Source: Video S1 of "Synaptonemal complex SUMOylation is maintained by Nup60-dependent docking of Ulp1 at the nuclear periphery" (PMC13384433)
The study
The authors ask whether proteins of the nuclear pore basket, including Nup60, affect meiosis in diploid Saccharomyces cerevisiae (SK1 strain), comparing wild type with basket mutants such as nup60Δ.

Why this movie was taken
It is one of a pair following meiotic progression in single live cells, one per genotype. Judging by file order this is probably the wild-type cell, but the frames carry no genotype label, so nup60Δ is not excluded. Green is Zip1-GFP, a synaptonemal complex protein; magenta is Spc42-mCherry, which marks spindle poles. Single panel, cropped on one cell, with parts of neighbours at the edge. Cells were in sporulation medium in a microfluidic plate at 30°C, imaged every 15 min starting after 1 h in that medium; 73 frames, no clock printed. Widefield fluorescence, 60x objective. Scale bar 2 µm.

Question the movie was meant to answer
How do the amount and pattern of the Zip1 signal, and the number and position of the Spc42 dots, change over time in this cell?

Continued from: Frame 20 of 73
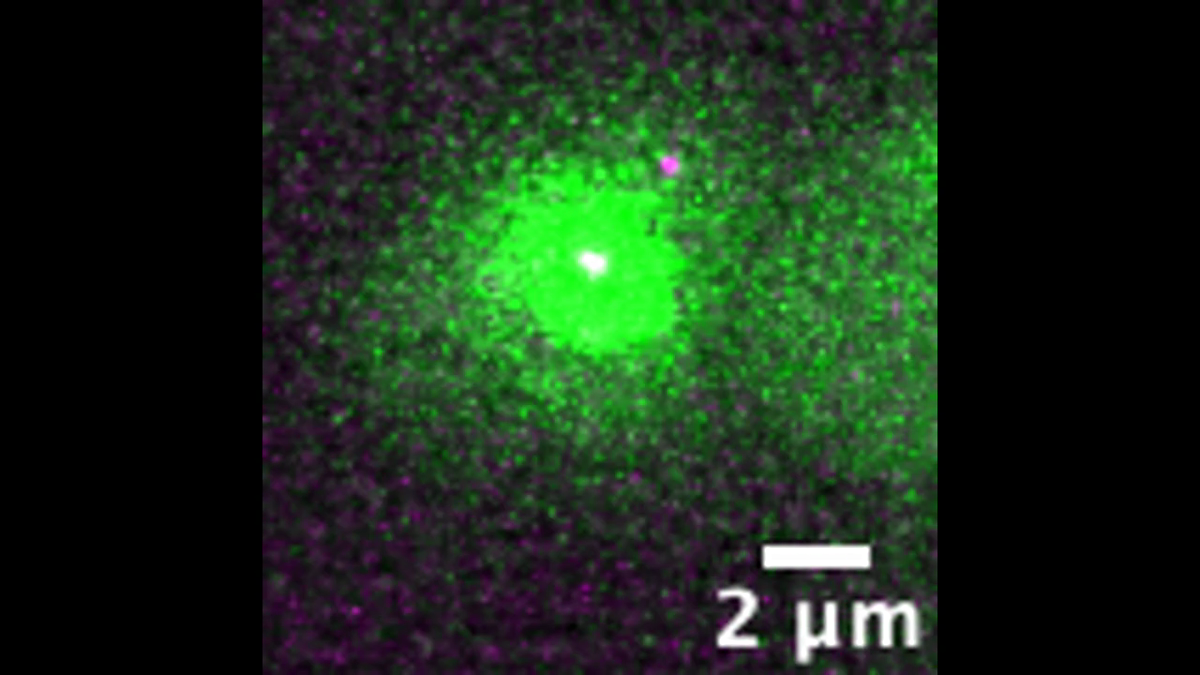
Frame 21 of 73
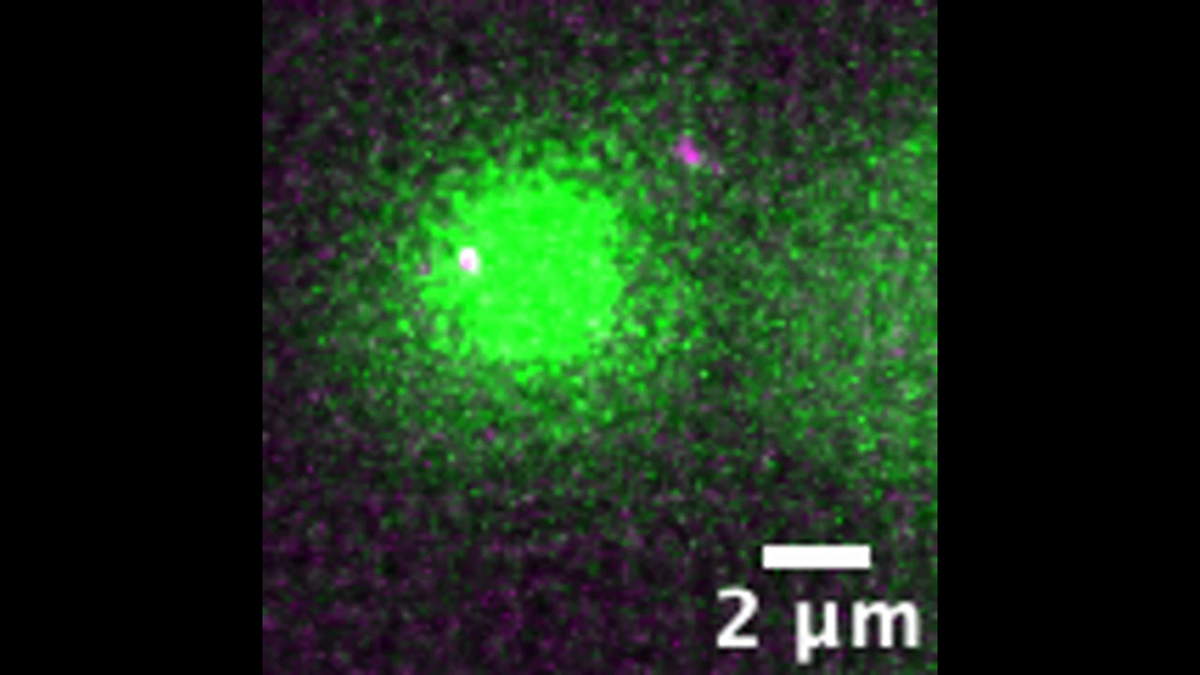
The cell is still in meiotic prophase at about 6 h, and its Zip1-filled nucleus has both moved across the cell and turned. The Zip1 mass shifted roughly 1.2 µm, while the spindle pole travelled about 2.3 µm the same way, from the middle of the mass to its leading side. Translation alone cannot explain that difference. Rotation of the nucleus, carrying the pole from its upper or lower face toward its side, probably can, with cytoskeletal pulling a plausible cause.

The Zip1 domain is again nearly round, about 3.5 µm across, and the grainy shoulder is gone, which supports passing deformation or tilt. Its edge is softer and its interior slightly mottled; defocus is more likely than early Zip1 loss, because the total spread has not shrunk.

Spc42 on this nucleus remains one compact focus. The second dot, now elongated, hardly moved and lies about 4.5 µm away, well outside the Zip1 mass. Its failure to follow the nucleus strengthens the case that it belongs to another cell.

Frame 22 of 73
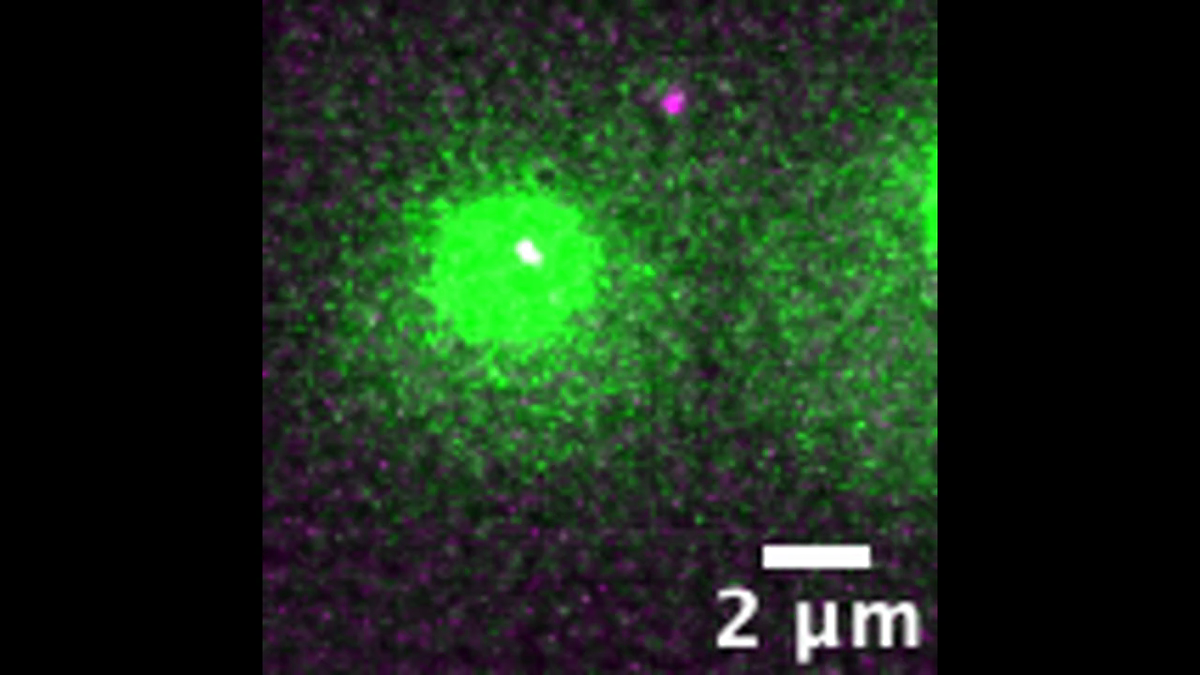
The cell is still in meiotic prophase at about 6¼ h, and its nucleus has probably turned back on itself. The spindle pole moved about 1.1 µm, from the side of the Zip1 mass to near its centre, while the mass itself shifted only about 0.3 µm the opposite way. A pole anchored in the envelope and carried back onto the nucleus's upper or lower face would look like this. Such reversals fit back-and-forth cytoskeletal pulling better than steady rotation.

The Zip1 domain is smaller, about 3 µm across, but more uniform and sharper-edged. Refocusing explains that better than Zip1 loss and supports defocus as the cause of the earlier mottling. Spc42 forms a slightly elongated focus, not two separate poles.

The outside Spc42 dot moved about 0.9 µm independently of this nucleus, again pointing to another cell. Bright Zip1 has returned at the field edge, so its earlier disappearance was probably movement out of the crop or focus, and a neighbour is probably in prophase too.

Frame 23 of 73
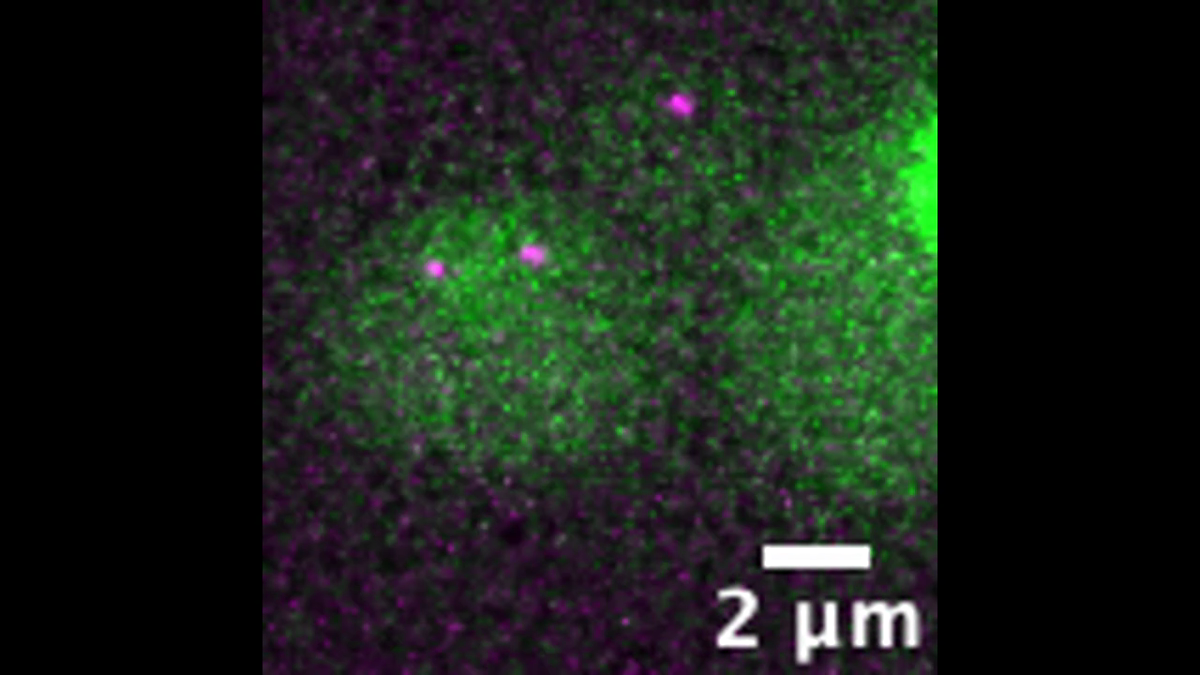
The cell has left meiotic prophase and built a short meiosis I spindle. Within 15 minutes, by about 6.5 h, the nuclear Zip1 mass collapsed to a faint haze around the poles, and the single Spc42 focus gave way to two about 1.8 µm apart. The neighbour's Zip1 stays bright and the poles are sharp, so bleaching or defocus cannot explain the loss. The cytoplasm did not brighten, so Zip1 was probably degraded rather than merely released.

In other work, Ndt80 switches on the polo kinase Cdc5, which drives synaptonemal complex disassembly, and B-type cyclins, which promote pole separation by kinesin-5 motors. Both changes fit that switch, but their order is unresolved at this sampling. The pole spacing suggests prometaphase or metaphase I, before spindle elongation.

Zip1 was visible for roughly 4 h. With both poles now accounted for, the outside dot almost certainly belongs to another cell.

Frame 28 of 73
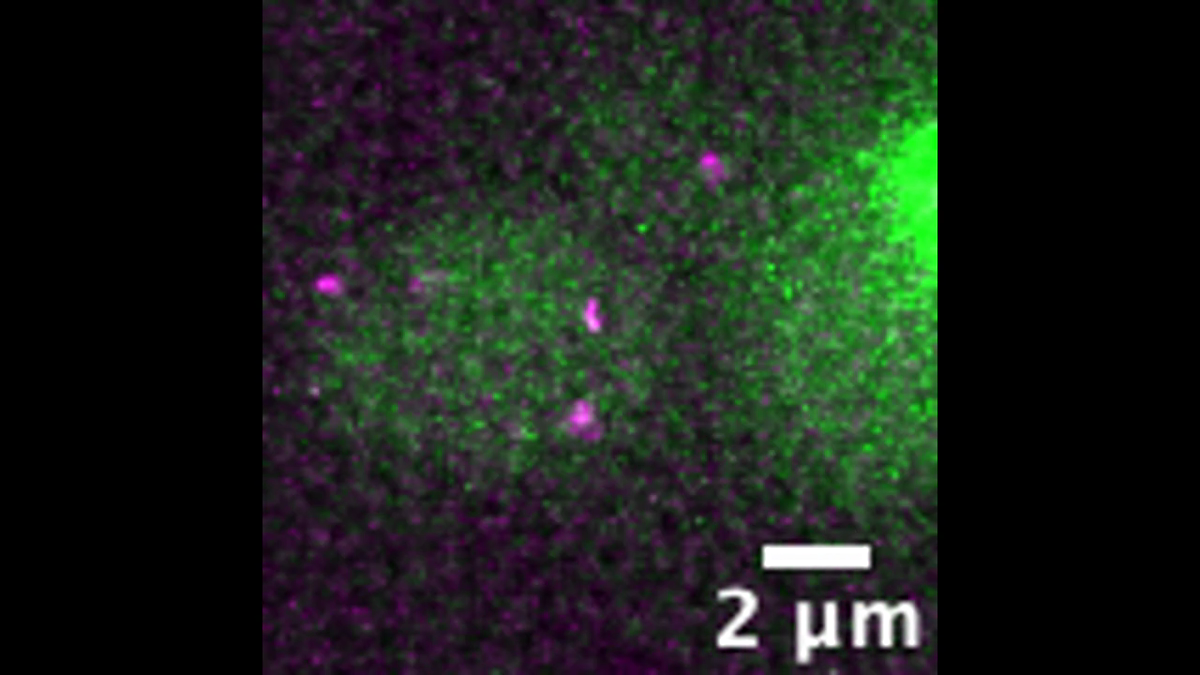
The cell has completed meiosis I pole separation and, by about 7¾ h, assembled two short meiosis II spindles. The poles first stayed about 2 µm apart while the spindle turned. By 7 h they had jumped to about 6 µm, nearly the cell's length, as expected for anaphase I, when homologues are pulled apart; the chromosomes themselves are unlabelled. Spacing then fell to about 4.7 µm, perhaps through spindle breakdown and relaxation, or tilt. By 7½ h each pole had given rise to a pair, and the pairs remain 1.7–1.9 µm apart, with one dot faint, probably out of focus.

In other work, partial cyclin-dependent kinase activity between divisions lets poles be relicensed without another round of DNA replication. Four separated poles within an hour of metaphase I fit that.

Residual nuclear Zip1 haze has faded and not returned, consistent with irreversible prophase exit. The edge neighbour keeps bright Zip1, with one Spc42 dot briefly visible over it, so it probably remains in prophase.

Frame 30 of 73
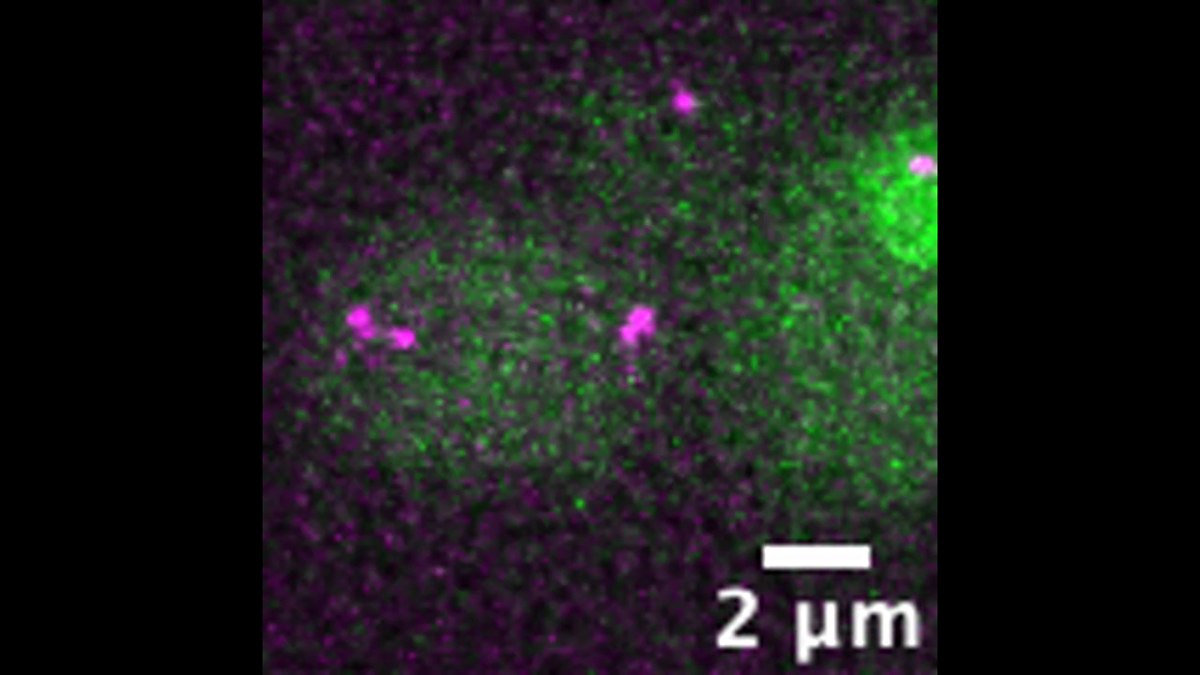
The cell has probably gone through anaphase II, although pole pairing makes this uncertain. At about 8 h, four Spc42 foci sat as two close pairs at opposite ends of the cell, about 6.8 µm apart, up from 4.3 µm. Within the pairs, spacing fell from 1.7–1.9 µm to 0.5–1 µm. Two spindles elongating side by side, each with one pole at either end, would produce this as sister chromatids separate. By 8¼ h the pairs had drawn in to about 4.7 µm, resembling the retreat after meiosis I and perhaps reflecting spindle breakdown. Alternatively, each close pair is still one short meiosis II spindle, tilted and moved; without labelled microtubules or chromosomes, neither is proven.

Zip1 stays at background, so nothing suggests a return to prophase.

The edge neighbour's nuclear Zip1 dimmed markedly in the last 15 minutes, beside one clear pole. It may be starting prophase exit, but a shift in focus or position could contribute.

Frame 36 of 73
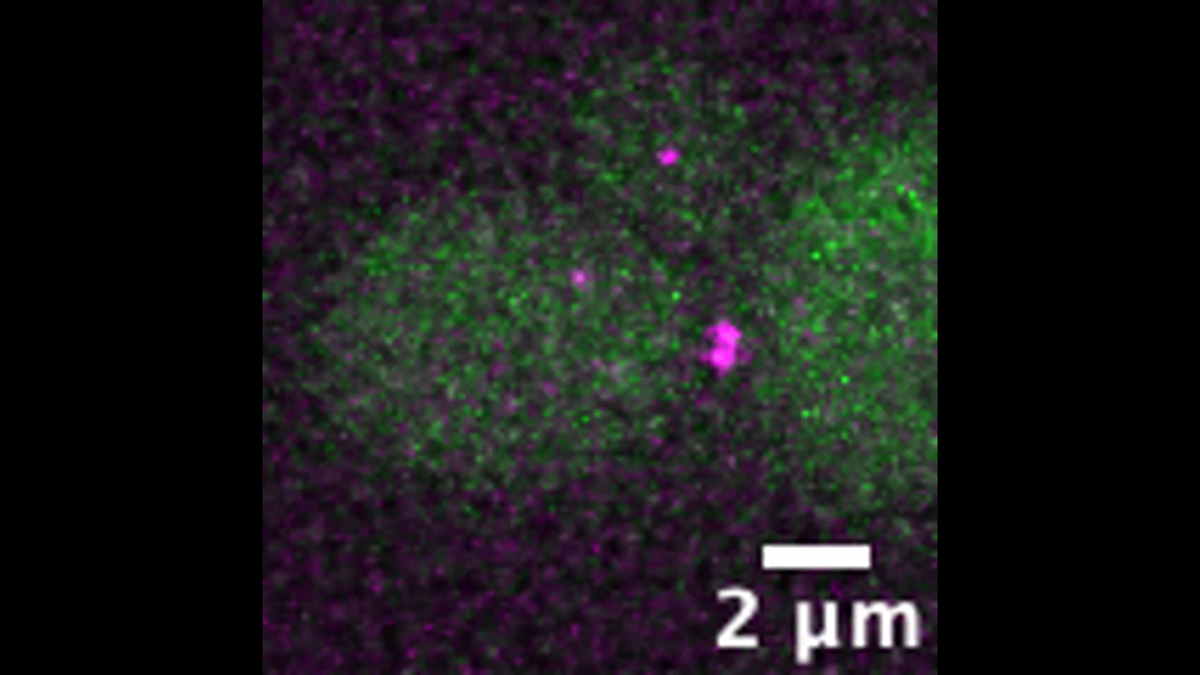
The cell has probably finished meiosis II and is moving into spore formation. Its four strong Spc42 foci vanished within 15 minutes, by 8½ h, and for over an hour since it has shown only one or two weak, shifting dots, or none. The dot outside the cell stayed sharp at first, so a field-wide focus shift is unlikely. Spc42 may have been lost or diluted as the poles were remodelled; alternatively, haploid nuclei packed at different depths may lie out of focus. In other work, modified meiosis II poles nucleate the prospore membranes that enclose each nucleus, but spores cannot be seen here. Zip1 stays at background.

The edge neighbour supports its suspected prophase exit: nuclear Zip1 disappeared in the same 15 minutes while its pole stayed sharp. By 9¼ h, two foci about 2 µm apart fit a meiosis I spindle; 15 minutes later they were at least 3 µm apart, suggesting anaphase I. The current close doublet, in the gap between the cells, is probably one of its poles reduplicated, with the other beyond the crop.

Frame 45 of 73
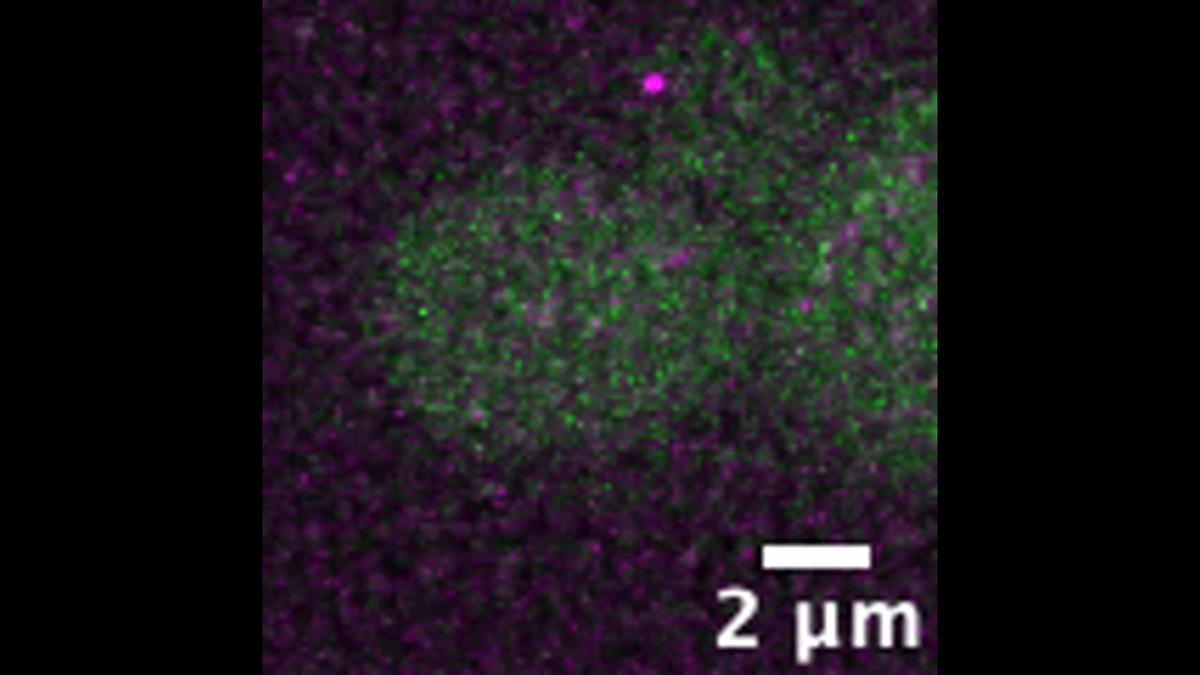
The cell remains in its post-meiotic state through 12 h, probably maturing spores: Zip1 stays at background, and Spc42 appears only as a few weak dots that come and go, about a third as bright as the meiosis II poles, with no new bright poles or further division. In other work, each haploid nucleus keeps one pole, so the missing dots are probably dim or out of focus rather than absent.

The edge neighbour now strengthens the idea that Spc42 fades with meiotic stage. Its bright doublet widened from about 0.4 to 0.5 µm by 10 h, consistent with reduplicated poles separating for meiosis II. From 10¼ h the doublet broke up, and the foci within that cell dimmed stepwise until all were weak by 11 h. This cell's dimming came 2 h after nuclear Zip1 loss and was abrupt; the neighbour's came about 1¾–2½ h after and was gradual. A shared programme is therefore plausible, perhaps pole remodelling or scattering of haploid nuclei in depth, though exit of part of the bright pair from the crop is not excluded.

The third cell, the small neighbour whose single pole has been visible since this cell entered prophase, keeps that pole bright apart from time points when it blurs out, and has no nuclear Zip1. Bleaching or field-wide defocus alone therefore cannot explain the weak poles.

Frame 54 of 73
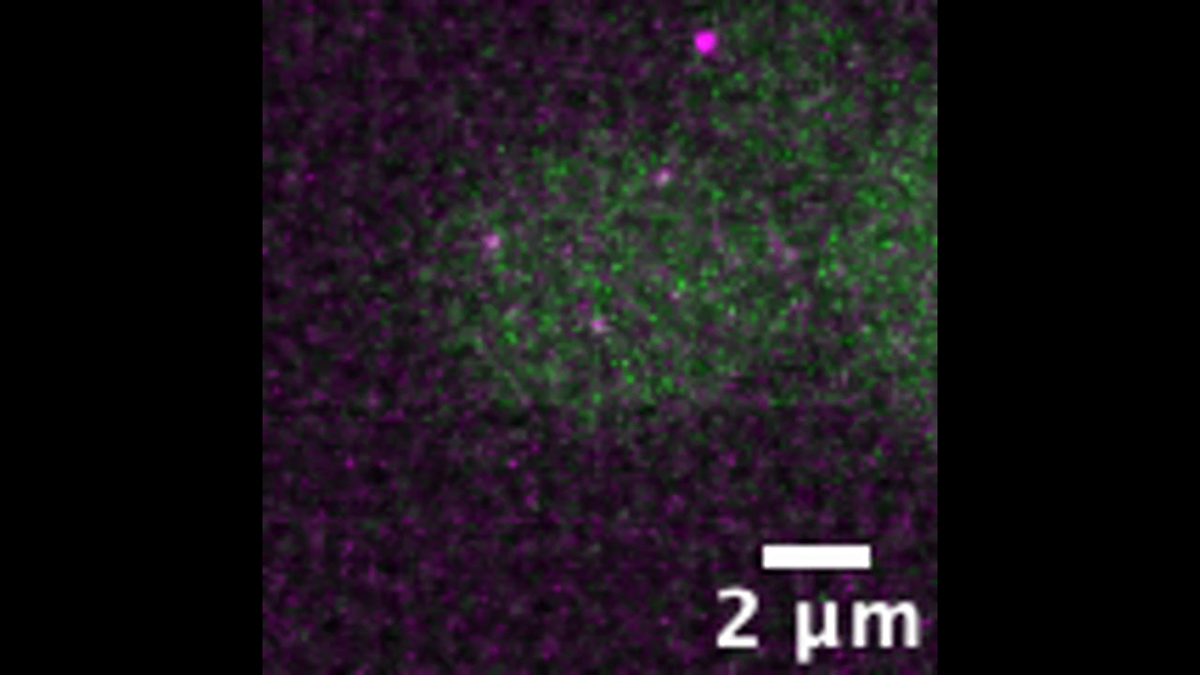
The cell looks post-meiotic, and it probably now holds four haploid nuclei, each keeping one dim spindle pole. Through the past hour, to about 14¼ h, weak Spc42 foci recur at roughly the same four sites: near each end of the cell and on either side between them. Three are clear now, 2.4–3.4 µm apart, and the fourth is barely above noise. This stable diamond, unlike the shifting dots before it, fits nuclei held in place inside forming spores, although spore walls are not visible. It favours dim poles sometimes out of focus over complete Spc42 loss. Some foci also carry weak signal in the Zip1 channel, so autofluorescent granules remain possible.

Nuclear Zip1 has not returned, and no bright poles suggest another division or spore germination.

The third cell's pole briefly looked elongated around 12½–12¾ h but is again one bright focus, without nuclear Zip1. It has therefore shown no lasting pole separation or visible meiotic entry, and its brightness suggests that the dimming belongs to meiotic cells.

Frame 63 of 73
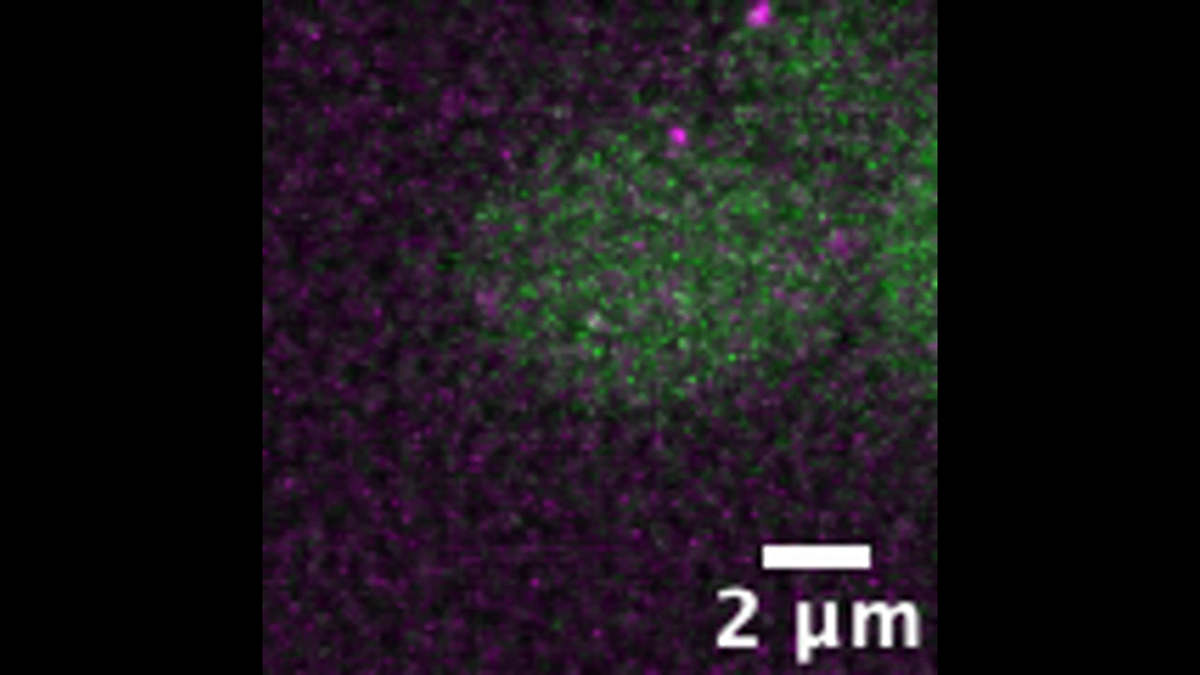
The cell most likely remains a four-spore ascus, now 16.5 h into sporulation medium. The four-site arrangement of dim Spc42 foci persisted for more than two hours, with all four sites detectable together at several time points. Mostly lacking a matching Zip1-channel signal, these foci are more likely four spindle poles, one per haploid nucleus, than autofluorescent granules. The focus between the two ends on one side is the exception: it now carries signal in both channels and may be a granule near a fainter pole.

The end-to-end foci ranged from about 4.3 to 6.6 µm apart without losing the arrangement, suggesting that the nuclei or whole ascus shift and tilt rather than divide. One focus has suddenly sharpened and brightened at the cell edge; a pole entering focus is more likely than renewed Spc42 assembly.

Nuclear Zip1 stays absent; a brief rise in diffuse signal reversed. The third cell's pole repeatedly looked elongated or lobed, but no lasting separation followed.

